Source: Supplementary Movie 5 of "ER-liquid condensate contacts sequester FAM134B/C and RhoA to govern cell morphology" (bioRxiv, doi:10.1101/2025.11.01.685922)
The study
The authors work with mouse pancreatic ductal adenocarcinoma (PDAC) cells in culture. They study the ER-phagy receptors FAM134B and FAM134C and the cAMP-binding protein PRKAR1A, and test whether these proteins affect cell shape and movement when cAMP is raised with the drug forskolin.

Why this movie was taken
It is the vehicle control of a scratch wound assay, to be compared with forskolin-treated wild-type and knockout cells. A layer of wild-type PDAC cells was scratched with a pipette tip, washed, and kept in low-serum medium (1% FBS) with DMSO, the solvent used for forskolin. It is a single phase-contrast view taken with a 4x objective, with no fluorescent marker. The cell layers lie to the left and right, with the cell-free scratch between them. Imaging began about 1 h after treatment was added, one frame every 30 min; the printed clock runs from 00:00 to 22:30 h. Scale bar 100 µm.

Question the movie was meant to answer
How do the wound edges and the cells along them behave over about a day without forskolin, and how far does the gap change?

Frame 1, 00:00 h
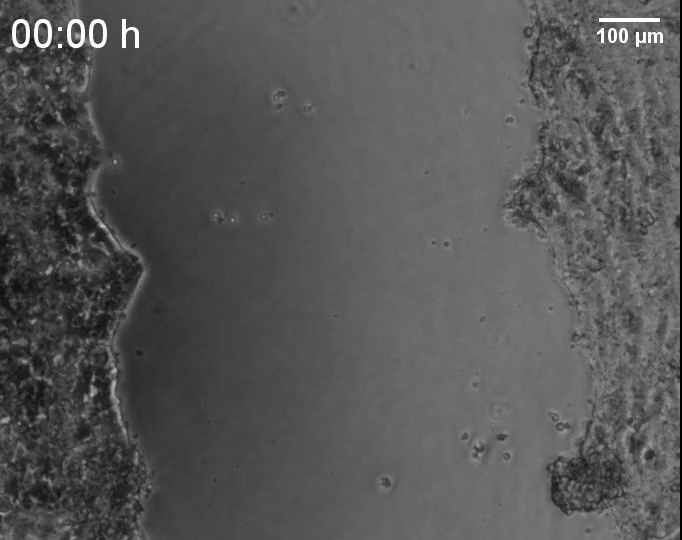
These PDAC cells are ductal carcinoma cells that grow as a crowded, adherent sheet, and the scratch has given the cells at its edges free space on one side. In other epithelial and carcinoma cultures, such cells respond by polarising: Rac- and Arp2/3-driven actin pushes lamellipodia outward, new integrin adhesions grip the dish, myosin pulls the cell body along, and cell-cell junctions carry the tension to the rows behind. Raised cAMP can alter this machinery, largely by releasing PKA catalytic subunits from regulatory subunits such as PRKAR1A. Here the cells receive only DMSO, so the movie should show their baseline movement, and 1% serum should limit, though not abolish, the contribution of proliferation.

About an hour into treatment, the wound is open, roughly 650 to 770 µm across, and no cells bridge it. Both sheets are so dense that single cells are hard to pick out. The left margin is mostly a smooth, phase-bright contour, probably a thick or slightly retracted sheet edge, whereas the right margin is ragged, with compact clumps that were probably pushed up by the pipette tip. Broad lamellipodia or leader cells are not evident at this magnification, and the few small round bodies in the gap are probably loosened cells or debris. Migration has not visibly begun.

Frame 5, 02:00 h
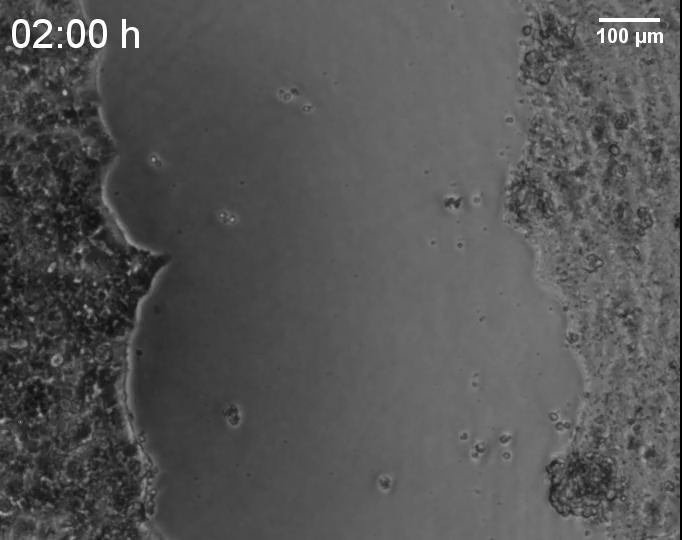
The PDAC sheets have begun migrating into the wound, with the cells at each margin still moving as a connected front. The left edge advances about 20-25 µm along most of its length. The fastest cells, at its pre-existing bulge, gain roughly 40 µm at a fairly steady pace and draw the bulge into a sharp point flanked by smooth concave arcs. Cells at this point probably act as leaders, pulling by Rac-driven protrusion and new adhesions. The arcs suggest a contour under tension, perhaps from a contractile actomyosin cable linking the slower neighbours, though phase contrast cannot show one.

On the right, the flatter sheet also advances about 15-30 µm and smooths its ragged margin by extending past the compact clumps, which barely move and are probably poorly attached. Progress this early, in 1% serum, points to spreading and migration more than proliferation. Small bodies that appear or shift abruptly in the gap are probably loose cells settling, since they then stay put.

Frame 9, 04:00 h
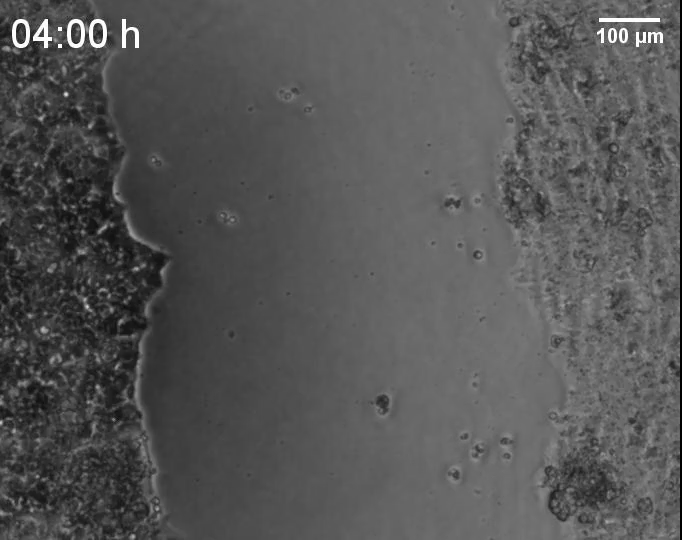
The PDAC sheets keep closing the wound, but the most advanced cells of the left sheet have stalled and their neighbours are catching up. The pointed tip holds its position throughout, while the edge on either side gains about 10-20 µm. This weakens the earlier idea that the tip cells act as lasting leaders. The large arc below the tip breaks into smaller scallops around a second small point, where a smooth, dark cell region meets the edge. Protrusion is probably now spread among more edge cells, with contraction or junctional tension holding the segments between them.

The right sheet is about twice as fast, gaining roughly 25-45 µm below its upper clump, including where its margin was most recessed. Its large lower clump loosens and its outline softens, suggesting that some cells are spreading back into the sheet or shedding. The widest part of the gap narrows by about 40 µm. Two bodies earlier judged settled relocate abruptly, so they were probably only loosely attached.

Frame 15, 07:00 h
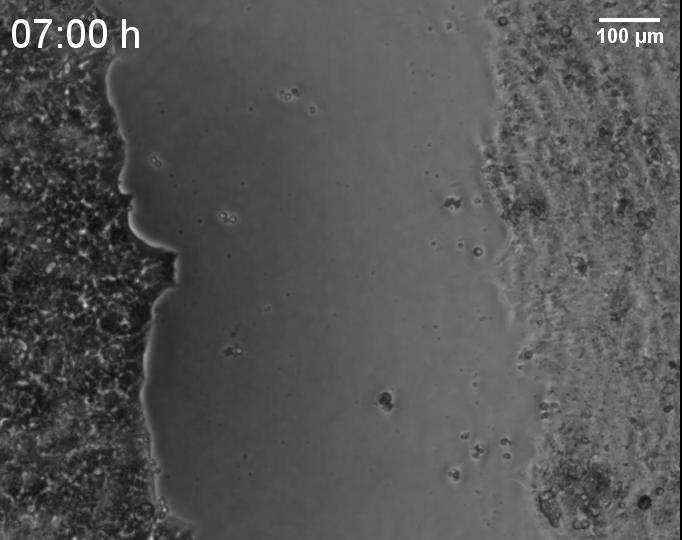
The two PDAC sheets are still migrating as connected fronts, but the right one now does most of the closing. Its edge gains roughly 35-45 µm along much of its length, against about 5-15 µm for most of the left edge, although the lowest stretch of the left gains nearer 30 µm. The slower left sheet is probably held back by cohesion and edge tension.

The right front, which had straightened, roughens from about 05:30 into small points with fine streaks behind them. Individual edge cells are probably elongating and pulling unevenly while staying attached to their neighbours. The upper clump thins and blends into the sheet as the margin moves past it, so it was less inert than I first suggested.

On the left, the sharp tip creeps forward and broadens into a blunt front about 50 µm wide, while the scallops below merge into a smooth contour. This supports protrusion shared among several edge cells rather than one lasting leader.

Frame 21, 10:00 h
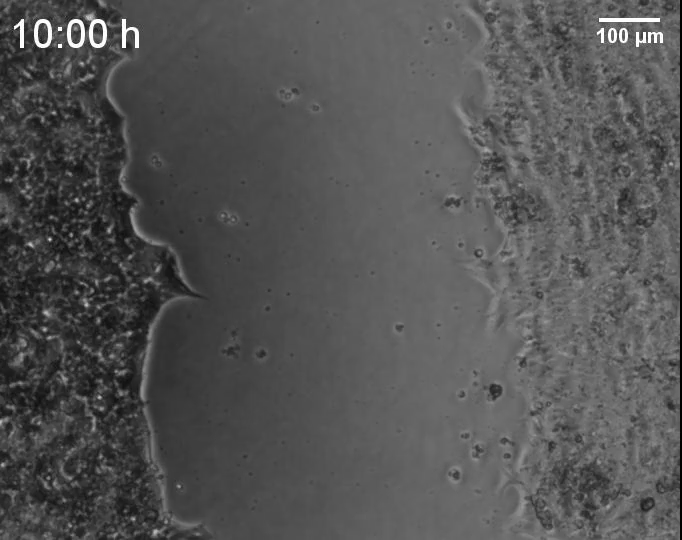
The left PDAC sheet is now advancing through a few protruding sites, with long stretches of edge lagging between them. The lower corner of the blunt front draws out from about 07:30 into a tapered spike, reaching some 45-50 µm farther into the wound by 10:00, while its upper corner stays almost still. One or a few cells there are probably polarising and pulling against their neighbours, and the concave edges beside the spike fit that tension. The blunt front was therefore only a phase: focused leading has returned, though whether the same cells are involved is unclear. The lowest stretch also gains about 20-30 µm, but much of the remaining left edge barely moves, and its upper part becomes scalloped again.

The right front advances over more of its length, gaining roughly 40-50 µm at its upper protrusion and 25-45 µm near the bottom, but little beside the upper clump. Slender cells project obliquely from it while staying attached, so cohesion is loosening locally without cells visibly breaking away. Opposite the spike, the gap is now about 470 µm.

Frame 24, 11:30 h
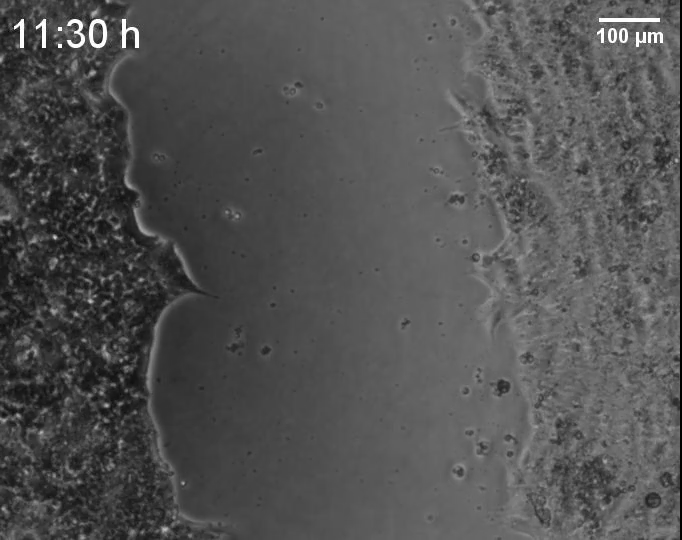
The two PDAC sheets now behave very differently: the left one has nearly stalled, while the right keeps closing the wound at least as fast as before. Small bodies stuck in the gap shift about 8 µm along with the whole field, so that much of the left edge's apparent advance is drift. Corrected for this, the left edge averages only about 1 µm/h. Its spike gains only about 10 µm, roughly 7 µm/h compared with about 18 µm/h before. Its tip becomes finer while the neighbouring arcs stay concave, as if protrusion there is nearly balanced by the pull of the sheet behind. Only the lowest stretch of the left edge advances more, by about 15-30 µm.

The right edge averages roughly 10-15 µm/h. Cells at its upper protrusion extend obliquely by about 20-25 µm and put out new thin processes, and a recess near the bottom fills in. A slender process midway down, still clear at 11:00, is no longer seen at 11:30, so it probably retracted: protrusions here are exploratory, and not all hold. The gap opposite the spike is about 450 µm.

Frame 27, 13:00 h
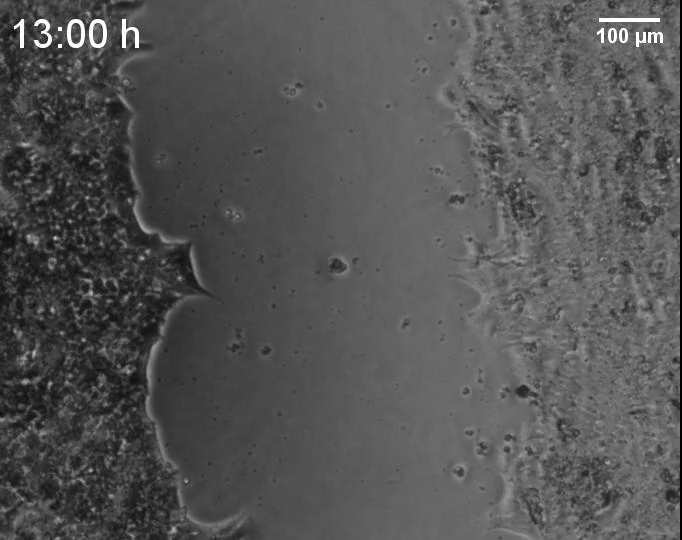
The left PDAC sheet is moving into the wound again through local bursts, so its stall at 11:30 was a pause rather than a plateau, and the right sheet has kept advancing throughout. With no field drift, the left spike's tip creeps only 5-10 µm, while the neighbouring upper corner jumps about 20-25 µm by 12:00, then slows, gaining about 25-30 µm in all. The cell or cells between them flatten into a smooth, dark web with a taut concave edge. Leading probably passes between neighbours as adhesion and tension rebalance. The lowest left edge also draws out a point by roughly 30 µm, while the long arc between hardly moves.

Right-hand cells extend slender processes about 35 µm farther midway down, narrowing the gap opposite the spike to about 410 µm. The upper protrusion gains only about 10 µm and becomes rounder, probably swapping a thin process for a broader lamella.

A large clump appears in mid-wound at 12:30 and shifts about 45 µm by 13:00. It is probably loose material, not a migrating cell.

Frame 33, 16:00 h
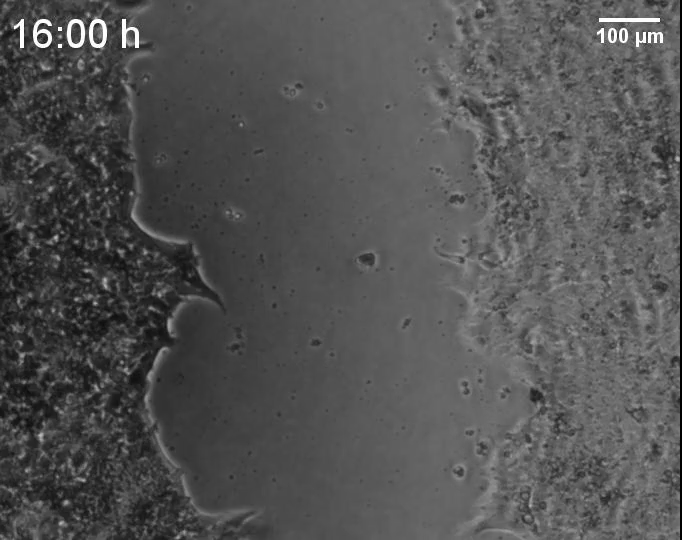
The PDAC sheets are still creeping inward through a few separate sites, and the left sheet has added a new one. In the arc below the old spike, edge cells that were nearly flush push out from about 14:00 and by 16:00 form a sharp cusp roughly 30 µm ahead, splitting the arc in two. A dark, elongated region behind the cusp suggests cells aligning and flattening toward it, probably under tension passed through junctions. The spike's tip bends along the wound and extends only about 15 µm, while its base fills out; this looks more like cell bodies following the tip than a leader outrunning the sheet. The lowest point gains about 25-30 µm, but the deep arc between stays put, so neighbours still resist.

On the right, cells fill a mid-margin recess by about 20 µm, extend a slender process about 25-30 µm and advance about 25-30 µm near the bottom. The gap opposite the spike is now roughly 390 µm. The mid-wound clump shifts again before 14:30, then stays put, consistent with loose material.

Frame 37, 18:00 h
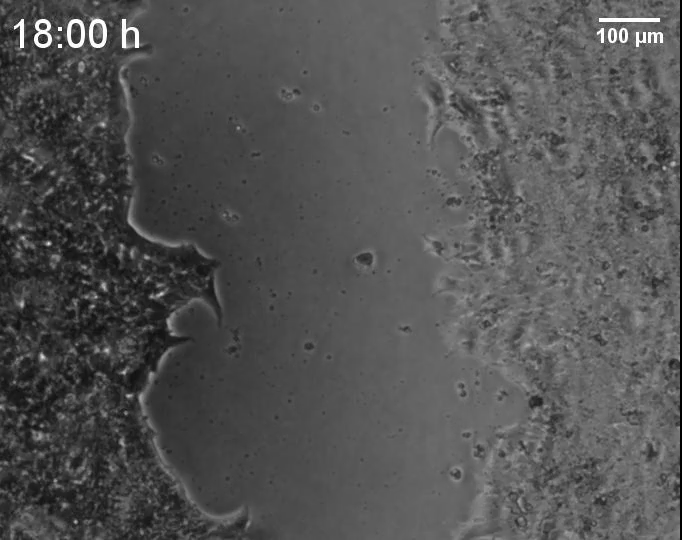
The left PDAC sheet is now spending much of its protrusion along the wound rather than across it. After allowing for about 5 µm of field drift, the old spike's tip gains almost nothing into the gap but slides about 20 µm toward the neighbouring cusp, while cells on its outer flank push out 30-35 µm into a new corner. This supports the earlier reading that cell bodies follow the tip, and that leading passes between neighbours.

Cells at the cusp advance about 35 µm by 17:30 as a thin, dark process, then nearly stop. The mouth of the bay between cusp and spike has roughly halved, to about 50 µm, yet its inner edge creeps forward by only about 8 µm, probably held back by tension in the cohesive sheet behind it. The lowest point turns and shortens slightly, and the deep arc still does not advance.

On the right, edge cells gain about 15-25 µm from the upper protrusion to mid-margin, where the slender process is replaced by broader cell fronts. The gap near the spike is down to about 360 µm.

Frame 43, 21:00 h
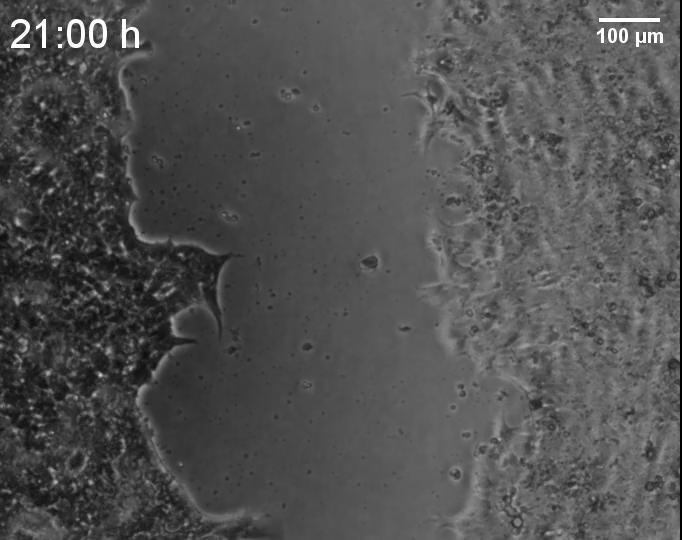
The wild-type PDAC cells are still narrowing the wound slowly, and at the old spike they now protrude in two directions at once. Cells at its outer corner advance about 10-15 µm by 20:30, then send a thin process about 20 µm farther across the gap by 21:00, while the tip slides another 20-25 µm along the wound. The smooth, concave edge between them looks like a contour stretched between two adhesive anchor points. The cusp gains only about 5 µm, and the bay's inner edge creeps by about as little, while the deep arc below does not advance at all, as if the sheet behind still restrains these segments. The lowest point lengthens by roughly 20-30 µm.

On the right, a cell in the upper protrusion becomes star-shaped, reaching about 30 µm into the gap with a fine process, probably exploratory. Mid-margin cells fill a recess and replace one slender process with another farther down. The gap opposite the old spike is about 330 µm, roughly half its starting width, and that at the lowest point is nearer 300 µm, with no contact between the sheets.

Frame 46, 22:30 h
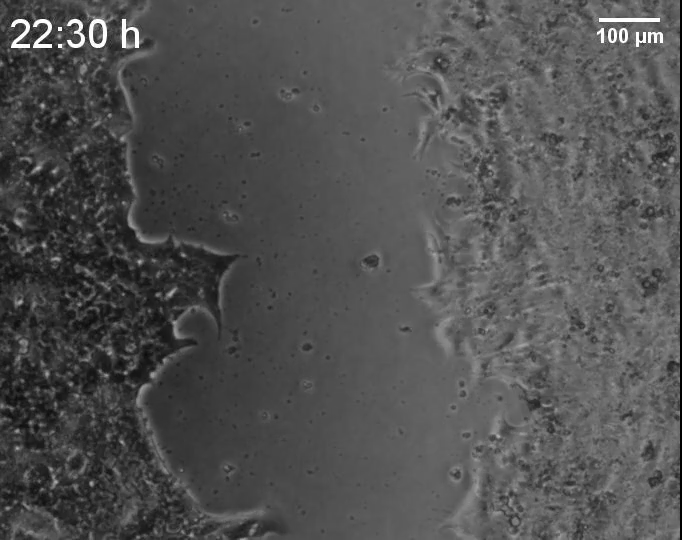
The wild-type PDAC cells end the movie with most of the left front consolidating rather than advancing. At its outer corner, the thin process seen at 21:00 gains only about 5 µm at most, while the dark cell region behind it fills out, as if cell bodies are following the tip. The sideways tip and cusp stop about 40 µm apart and the bay stays open, so their neighbours' tension probably still balances protrusion. Only the lowest point clearly changes, broadening into a thicker front and gaining up to about 20 µm.

On the right, edge cells above the star-shaped cell extend new fine processes about 35 µm, mostly by 22:00, and a mid-margin process gains about 15 µm. The star-shaped cell's own process persists, so it was less transient than "exploratory" implied.

The gap is about 315-320 µm opposite the old spike, roughly half its starting width, and about 290 µm at the lowest point, but far wider between and above them. Over the day, these control cells close the wound unevenly and only partly, through local, intermittent protrusion from largely cohesive sheets.

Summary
The PDAC cells behaved as cohesive sheets whose edges crept into the wound. Edge cells probably protrude by actin assembly and grip the dish, while junctions and myosin tension restrain them, though phase contrast shows only the shapes this would produce. Until about 04:00 h the edges advanced as connected fronts, at similar speed for the first 2 h; from then on the right one was faster. From 07:30 the left edge concentrated its progress in a spike, later joined by a cusp (from 14:00) and a lengthening point at the bottom. At 10:00-11:30 the left edge nearly stalled (about 1 µm/h on average), then resumed in local bursts, while the right kept moving at roughly 10-15 µm/h. By 18:00 the spike's tip was turning along the wound while neighbours pushed out a new corner. Right-hand cells extended thin processes, some retracting or being replaced and others persisting to 22:30. Over the movie the right edge advanced about 100-250 µm (about 200 µm on average away from the loose bodies). The left averaged about 85 µm: 40-60 µm in lagging stretches, 130-160 µm at the spike's corner and about 200 µm at the lowest point. Both slowed in the last hours, the right to about 5 µm/h. The sheets never met.

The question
Without forskolin, the edges stay mostly cohesive, move unevenly and close the gap only in part. From about 640-780 µm at 00:00, it narrows by 22:30 to about 320 µm at the spike, 290 µm at the bottom, 480 µm higher up and up to 630 µm at the deep arc. The mean gap shrinks by a little under 40%, from about 695 to 425-440 µm, with roughly 70% of the closing done by the right sheet. The frames at 00:00, 07:00, 11:30, 18:00 and 22:30 show this. The movie answers the baseline question clearly for this field, but only partly in general: it is one view, cells are barely resolved, and it says nothing about forskolin, FAM134B/C or PRKAR1A.

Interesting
First, the two sheets behave differently: the left is smooth and phase-bright, the right flatter, about twice as fast from 02:00 on, and more process-bearing. Density, thickness or scratch damage could set motility. I am confident of the difference, but not the cause; uneven illumination exaggerates the contrast. Test: replicate wounds, nuclear counts, E-cadherin and actin staining.

Second, the deep left arc makes almost no net advance after 07:00 and slips back by roughly 5-8 µm after 14:30, and the bay's inner edge creeps only about 15 µm after 16:00, while cells around them protrude. In other epithelia, concave edges close by purse-string-like contraction and convex ones by lamellipodial crawling (PMC12527913). A cable along a concave edge should pull it forward, so the stall points rather to tension in the sheet behind, or poor adhesion. The stall is clear, the mechanism a guess. Test: phospho-myosin and paxillin staining, laser cutting of the edge and of the sheet behind it, or myosin inhibition.

Third, leading seems to pass between neighbours, and the spike turns along the wound. Leaders may be temporary, or scratch-altered substrate may steer them; elsewhere, the pull of follower cells helps select leaders (PMC6110746). I am moderately sure of the pattern, unsure of cell identity. Test: sparse labelling with higher-magnification tracking, traction microscopy, and barrier-made gaps without scratching.

